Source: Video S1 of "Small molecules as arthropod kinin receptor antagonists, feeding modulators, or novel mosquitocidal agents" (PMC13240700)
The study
The authors test small molecules on the kinin receptor of the mosquito Aedes aegypti, a G protein-coupled receptor for kinin neuropeptides, and on gut tissue, feeding and survival of females.

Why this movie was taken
It is the control of the dissected hindgut assay. Tissue from a non-blood-fed female lies in a drop of Ringer's saline under paraffin oil in a well of a 24-well plate and receives only the kinin agonist analog 1728 (10 µM), with no test molecule. On-screen text reads "Control (+1728)"; arrows in the opening frame name the midgut, hindgut and M. tubules (Malpighian tubules). Filmed through a stereomicroscope. Magenta is not a stain: it is an overlay by EthoVision XT 17 marking pixels whose value changes between frames; it is absent from the opening frame. The methods say 30 s were filmed 1 h after treatment, but the caption says 5 min of exposure, and calls the tissue both hindgut and midgut. Playback speed and scale are not given.

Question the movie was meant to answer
How much does the tissue move with the agonist alone, and where?

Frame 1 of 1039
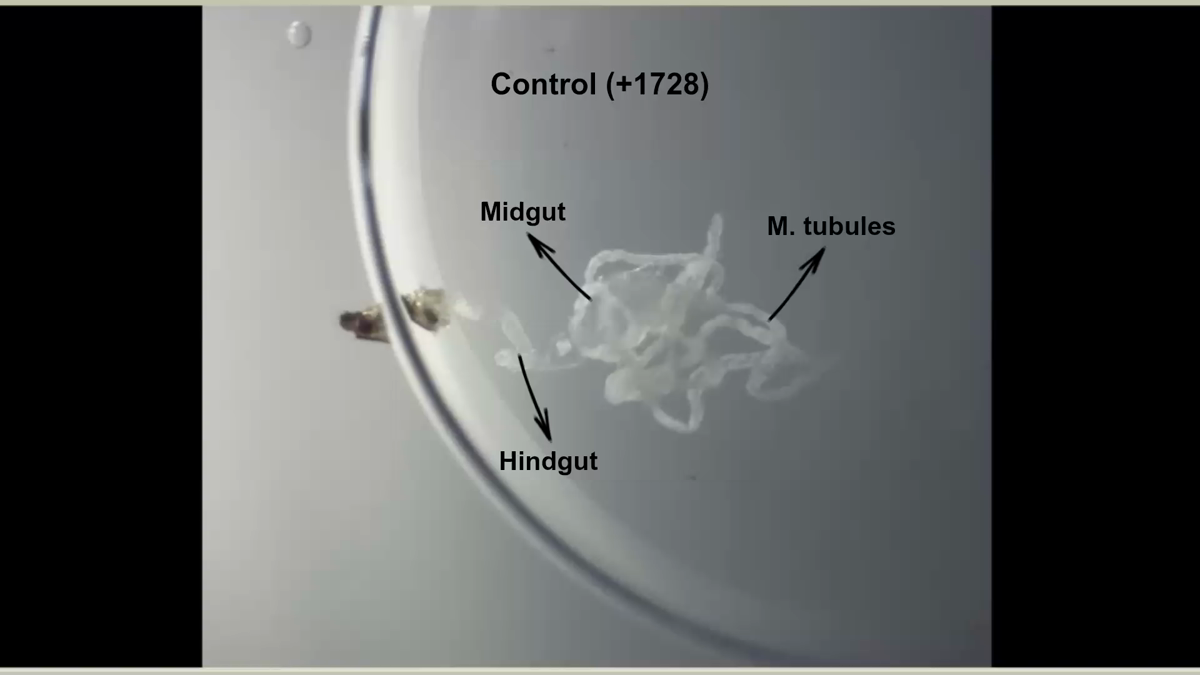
This is the isolated rear gut of an unfed female *Aedes aegypti*, a chain of organs that digests, excretes and moves waste without needing the brain. The midgut digests and absorbs; at its junction with the hindgut, five blind-ended Malpighian tubules normally secrete primary urine. The hindgut reclaims water and ions and propels the remainder to the anus. Visceral muscle around midgut and hindgut can contract in its own rhythm, which neuropeptides adjust. In other work, kinins bind a G protein-coupled receptor that raises intracellular calcium, stimulating hindgut contraction and, through the tubules' stellate cells, fluid secretion. Here analog 1728 should activate that receptor with no test molecule present, setting the reference level of movement.

The organs lie slack but look intact: the pale tubules loop around and beyond the midgut, and the thin hindgut runs toward a dark piece of cuticle, probably the abdominal tip. The midgut holds no dark blood meal, as expected in an unfed female. The tissue has already met the agonist, but one still cannot show whether its muscle is contracting, and the missing motion overlay does not mean rest. Because these organs are connected, a muscular pull could also drag the tubules passively.

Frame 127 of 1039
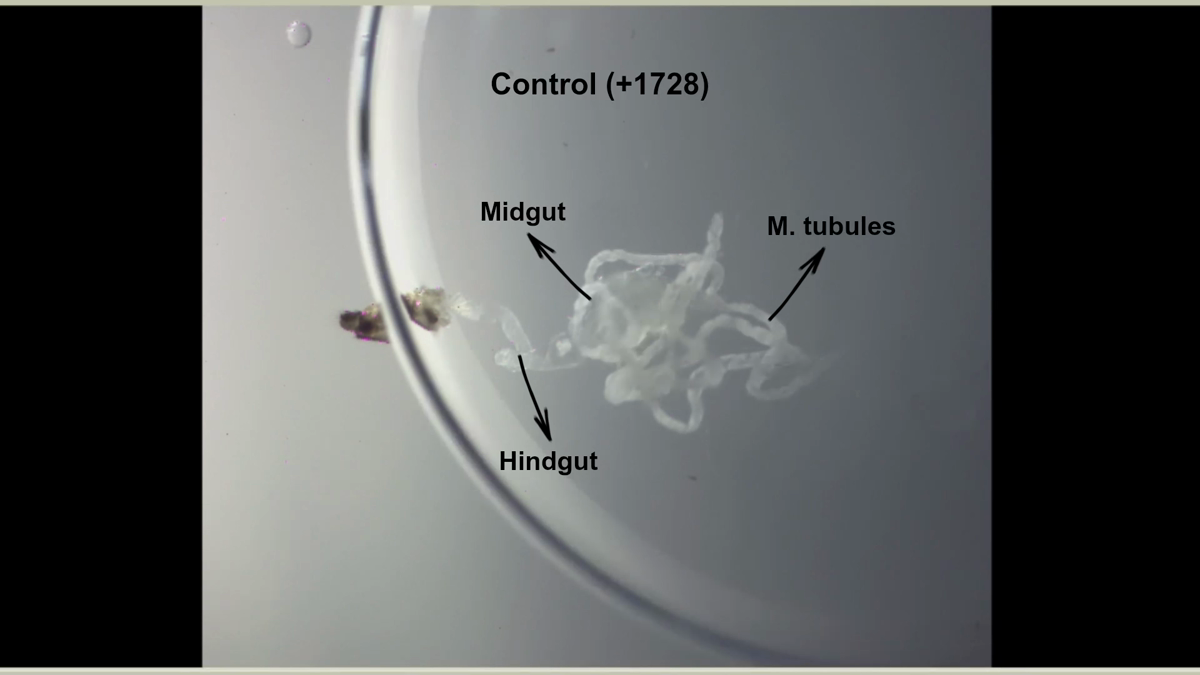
The gut makes no visible contraction in the little that can be judged here, because the film holds one still image until about frame 104 and then refreshes only every ten frames. Across the three fresh images the midgut outline and the tubule loops keep their places and no marks line the gut. If the kinin receptor is active, its muscle response is either between contractions or too small to shift the wall at this magnification. Intermittent activity would fit visceral muscle, which in other insects often contracts in bouts, but nothing here demonstrates it yet. Receptor signalling could also be driving tubule secretion unseen, since fluid crossing the epithelium need not move a tubule.

The motion overlay now marks mainly the edges of the dark terminal cuticle, which has no contractile power of its own. The droplet outside the well is flecked too, while the sharp well rim stays clean, so camera jitter is unlikely; cuticle and droplet seem to be creeping by a barely resolvable amount, perhaps as the liquid settles. A faint hindgut pull on the cuticle is possible, but these marks do not count as gut motility.

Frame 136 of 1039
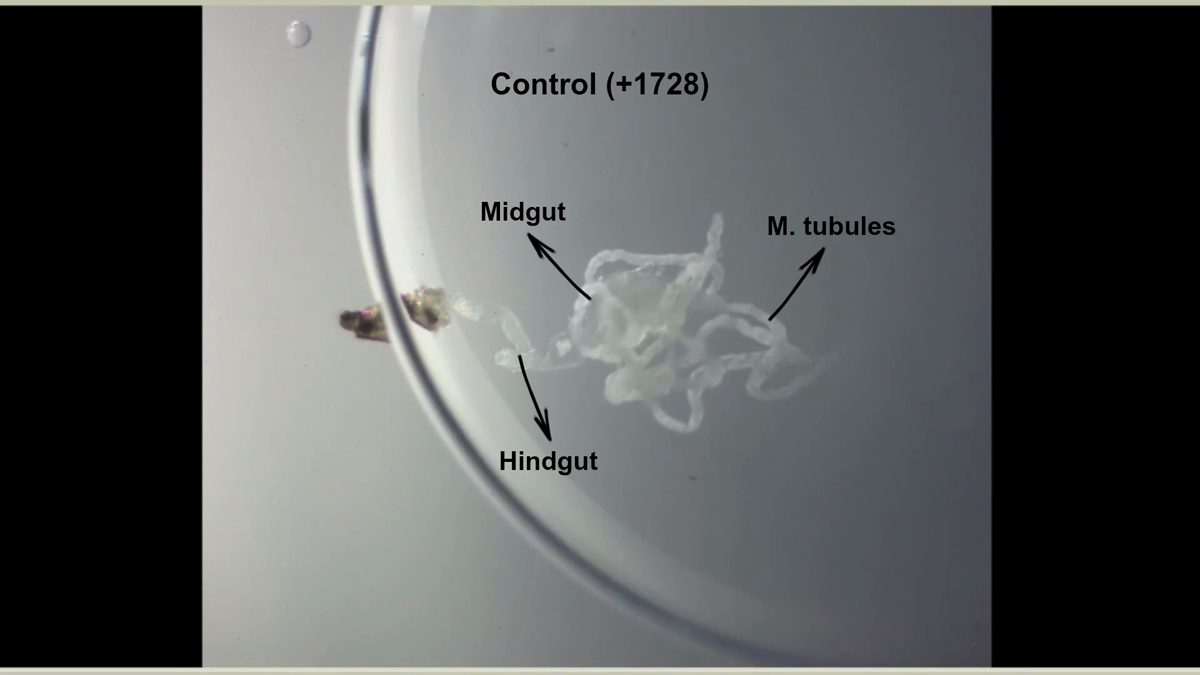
The gut stays mechanically quiet across the single fresh image this interval contains: the hindgut keeps its bend and width, and neither the midgut wall nor any tubule loop shifts. One new image is too little to tell an inactive muscle from one between contractions, so it says little about how strongly the agonist drives motility.

The overlay still sits on the terminal cuticle, but the marks have faded from its lower margin and remain as a few specks on its upper part. If the hindgut were tugging on this attachment, the cuticle and the adjoining stretch of hindgut should shift together; the hindgut does not visibly move. That weakens the idea of a muscular pull and favours slow settling of the cuticle at the well's edge, though a displacement below this resolution cannot be excluded.

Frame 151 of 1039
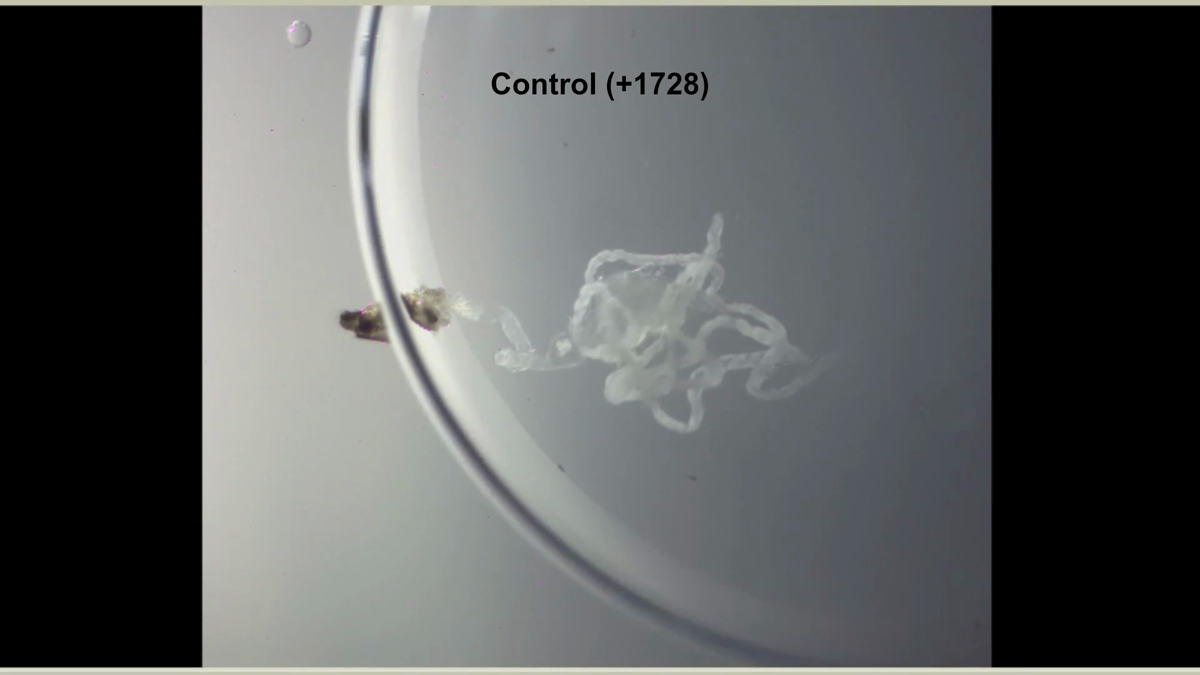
The gut still makes no resolvable contraction: the hindgut keeps its bend and width, the midgut wall does not indent, and the Malpighian tubule loops hold their positions. If analog 1728 is activating the kinin receptor, the visceral muscle is either between contractions or shortening too little to displace the wall. Steady tone is also possible, since muscle held at constant tension would not move; a motion readout cannot separate that from relaxation.

Overlay marks have largely left the terminal cuticle, and a few faint specks now lie on the tubule over the midgut and near the hindgut bend. The hindgut specks are where kinin-driven twitching would be expected, but the isolated droplet outside the well is flagged along its rim too, so specks this sparse prove nothing. The cuticle loses its marks without any gut shift, so they did not report a hindgut pull strong enough to move the gut.

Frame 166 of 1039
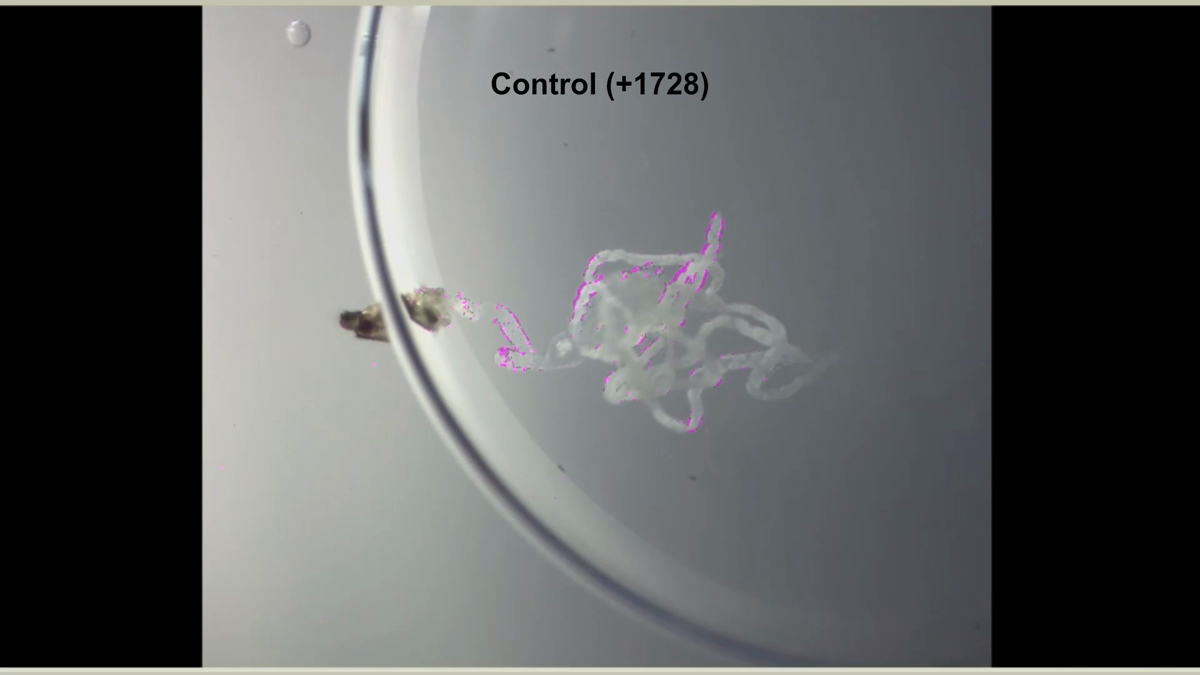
The gut now makes its first convincing movement after continued stillness: in one new image, ten frames after the last, the motion overlay appears along the hindgut, the midgut and several Malpighian tubules. The terminal cuticle, well rim and outside droplet stay almost unmarked, so camera jitter or a lighting change is unlikely. The overlay traces tissue edges, and the organs keep their overall layout, as expected from a small displacement without strong narrowing or a large fold.

Visceral muscle probably contracted briefly. The hindgut is a good candidate source, because marks line both its walls and crowd its bend while the hindgut-midgut junction and the farthest tubule loops are still almost clear. The midgut edge is marked in the same image, however, so which led is unresolved. The tubules of this mosquito largely lack muscle of their own; their marked edges, including the upright free end, more likely show passive dragging. This supports intermittent activity with the agonist present, although spontaneous contraction could look the same.

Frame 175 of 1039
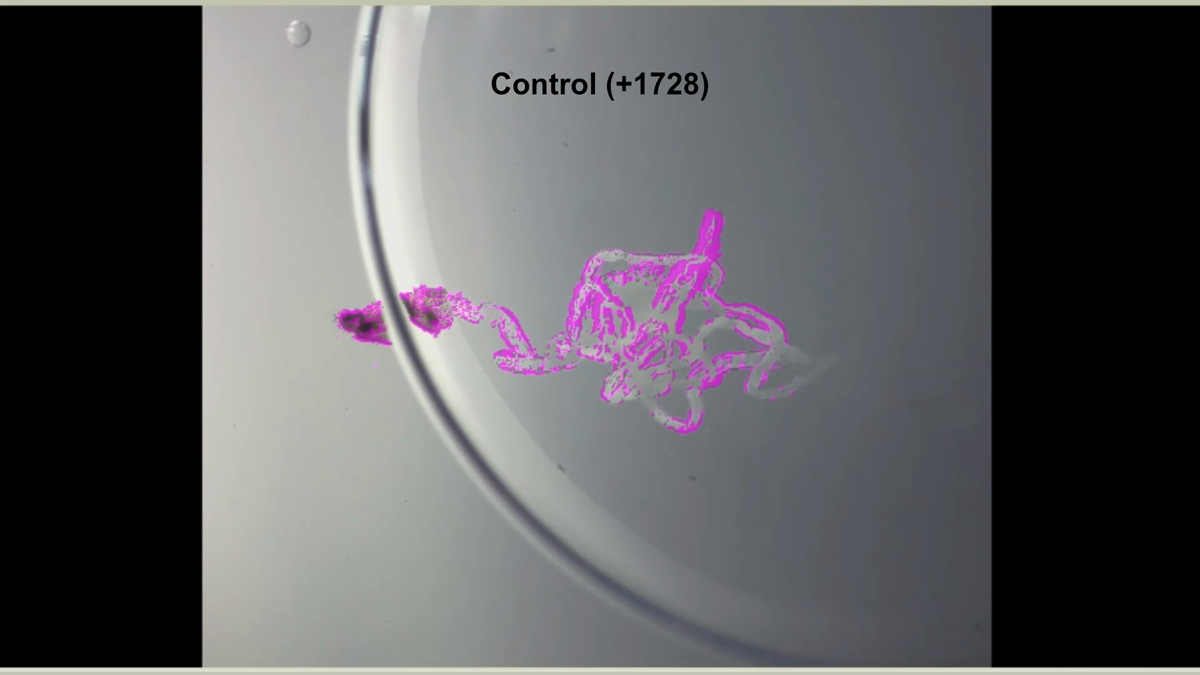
The twitch has grown into a movement of the whole connected preparation: in the next fresh image the overlay thickens over the midgut and tubules, spreads along the hindgut and now covers the terminal cuticle. The well rim and outside droplet stay unmarked, so camera shake is unlikely.

The upright tubule end and the tubule beside the midgut shift slightly toward the cuticle, while the hindgut bend moves less. That gradient would fit gut muscle shortening and drawing the midgut and tubules toward the cuticle, with the tubules carried passively. Calcium-driven contraction downstream of the kinin receptor is a plausible cause. However, no narrowing or travelling wave is visible, and the marking of the inert cuticle means the tissue may also be sliding or rocking in its saline drop. The overlay's extent therefore overstates how much tissue is contracting. The cuticle's marking now far exceeds its earlier faint specks and begins with the gut's, so a hindgut pull on it becomes possible again.

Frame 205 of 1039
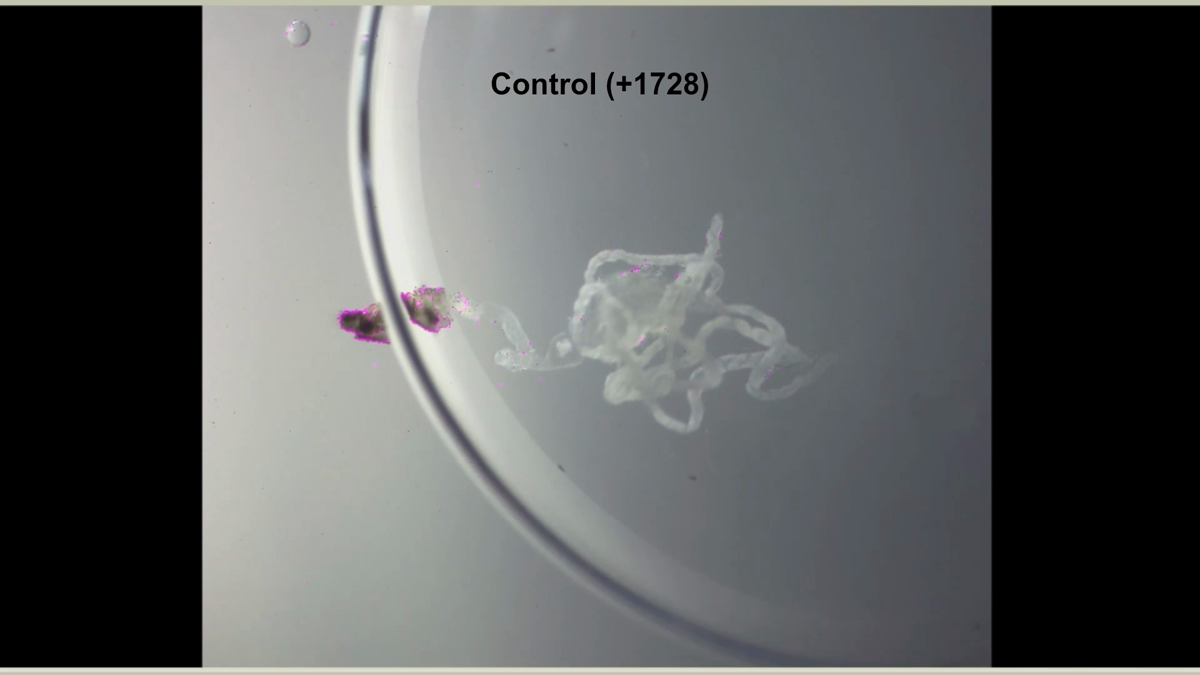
The gut's single bout of movement ends here and the tissue settles, probably as visceral muscle relaxes and the stretched organs recoil. The motion overlay stays dense over gut and tubules for about ten frames, then thins, leaving only scattered specks on them by frame 205. The upright tubule end returns almost to its resting place, away from the cuticle, reversing its earlier shift. Settling takes two or three fresh images, as expected if calcium is cleared and tension decays after a brief contraction, though passive slowing of tissue in saline would look similar.

The last clear marks line the hindgut bend, the midgut edge and the upright tubule, so no organ stands out as the source. No narrowing or travelling wave appears.

The cuticle was displaced too: midway through the bout it sits slightly nearer the hindgut bend, then moves back as the gut does. That fits a contracting hindgut tugging on its attachment, although rocking of the whole preparation could do the same. Marks linger on the cuticle after the gut is quiet, so it seems to settle more slowly. One bout followed by quiet fits intermittent motility, but cannot establish a rhythm or tie it to the agonist.

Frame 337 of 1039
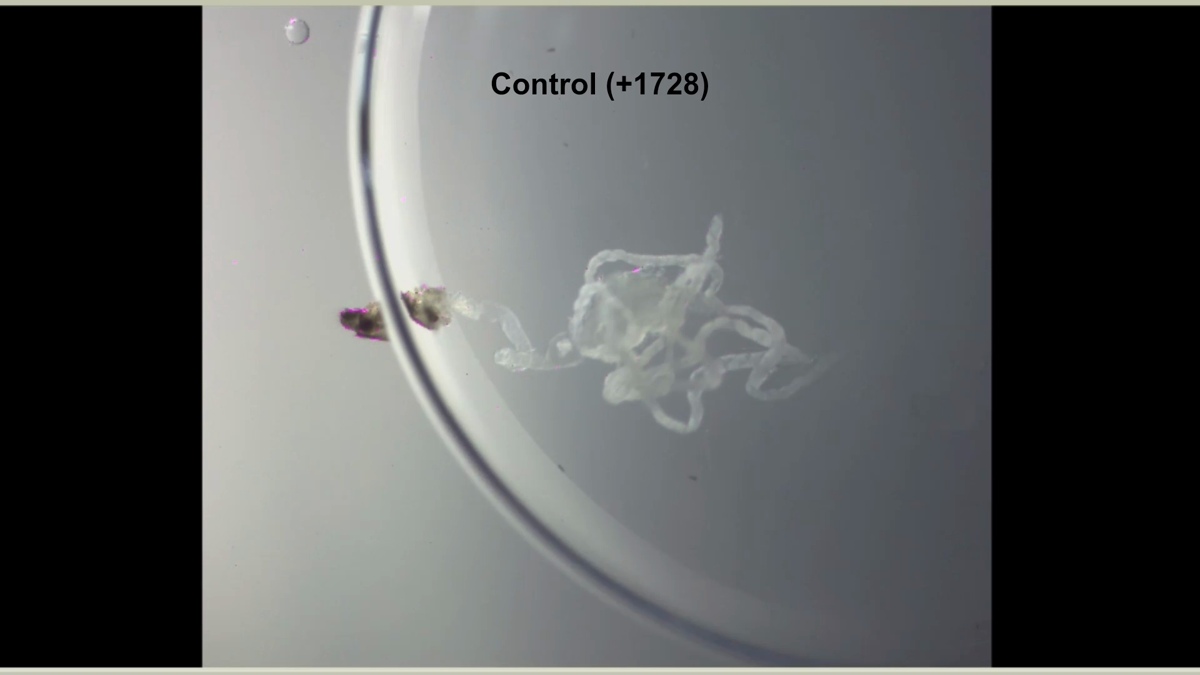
The gut moves in a second brief bout, then returns to rest, so the bout I called single was only the first of at least two. It begins weakly in the image starting at frame 275, about 110 frames after the first began: the motion overlay lines both hindgut walls and their bend, the midgut edge and the upright tubule, while the hindgut-midgut junction is almost clear. The marking is dense from frame 285, covers the midgut and most tubule loops by 293, and is nearly gone by frame 315; the well rim and outside droplet stay almost unmarked. The bout lasts about 40 frames, like the first.

Recurrence favours visceral muscle contracting intermittently, probably through repeated calcium rises, over one chance disturbance. The organs return to the same layout, as elastic recoil would produce, which makes lasting sliding in the saline less likely. Tubules are again probably dragged, and the leading organ remains unresolved because no narrowing or travelling wave is visible.

One interval cannot establish a rhythm, and spontaneous pacing, with or without kinin receptor drive, would look alike.

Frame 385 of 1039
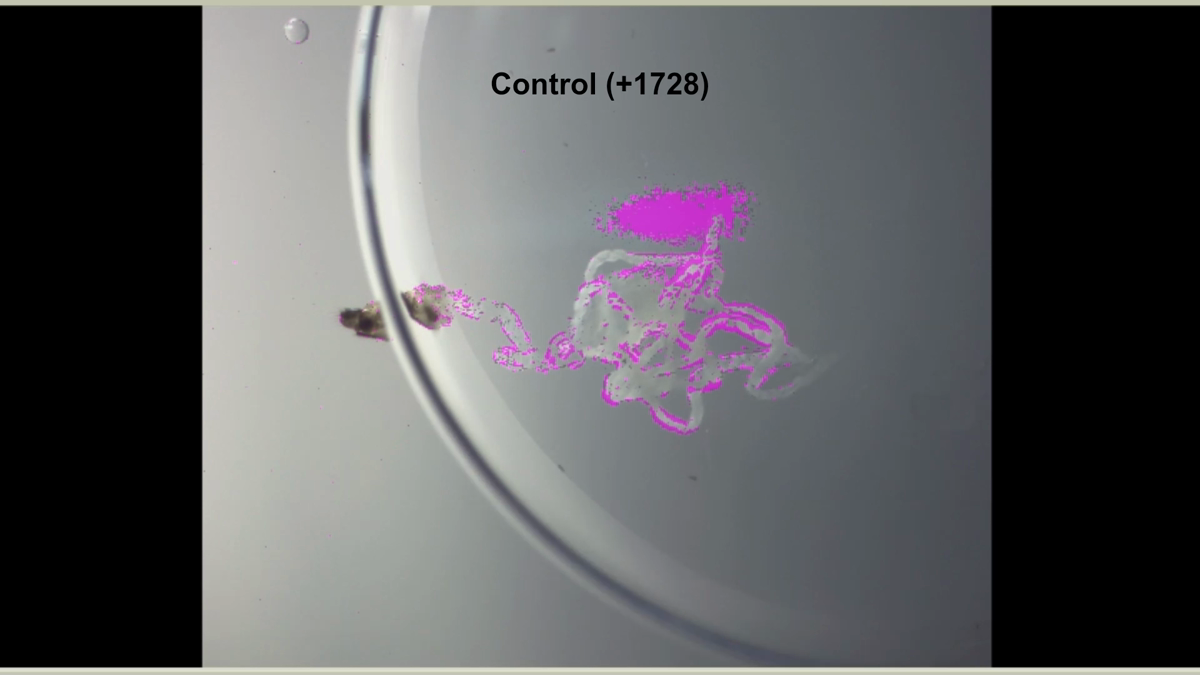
The preparation starts a third abrupt movement after a long quiet: gut and tubules lie still with only stray specks through frame 377, then in one fresh image the overlay lines both hindgut walls, the hindgut-midgut junction, parts of the midgut and many tubule edges. It begins about 110 frames after the second bout began, the same interval as between the first two. So far the preparation is evenly paced, as a pacemaker in the visceral muscle could produce, whether kinin receptor drive or spontaneous activity sets it; two intervals are few.

New here is a dense patch over tissue-free saline beside the upright tubule tip. The saline there had begun to brighten slightly one or two images before any organ moved, while the rest of the background stayed constant, so it probably reports changed reflection or refraction at the liquid surface. Because it came first, this bout's contraction cannot have started it; a surface shift could instead be moving the tissue or adding to its marks. The motionless well rim argues against camera shake but cannot exclude a jolt to the liquid, so this recurrence supports muscle activity less firmly than the second bout did. No wall narrowing is visible, and the upright end shifts only slightly.

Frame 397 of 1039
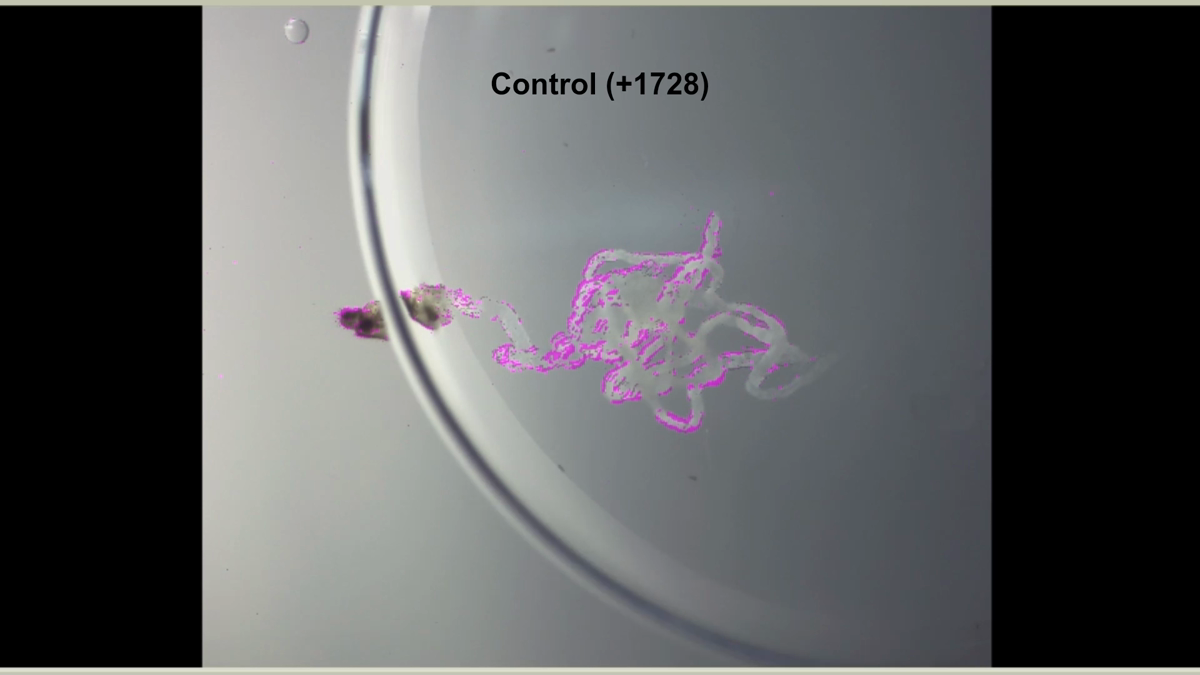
The third bout continues in the tissue, which fits gut muscle still contracting or recoiling, but the liquid is still disturbed. The overlay patch beside the upright tubule has vanished only because the saline there has stopped changing; it remains brighter than at rest. A shifted liquid surface therefore still competes with muscle as an explanation, and a jolt could leave loose organs rocking. The overlay lines the hindgut bend, the hindgut-midgut junction, the midgut edge facing the hindgut and many tubules.

The marking has thickened along that midgut edge and stays dense at the junction, while the tubule loops farthest from the hindgut carry less. The upright tubule tip shifts slightly toward the cuticle, as in the first bout, and also outward, as does much of the midgut mass. Shortening near the junction, perhaps from a local calcium rise, could tug the nearby tubules this way, but the outward drift common to so many organs is harder to explain by one pull, and no constriction or travelling wave is visible. The outer cuticle is now edged too, as it was in the earlier bouts, so a weak hindgut pull on it is possible.

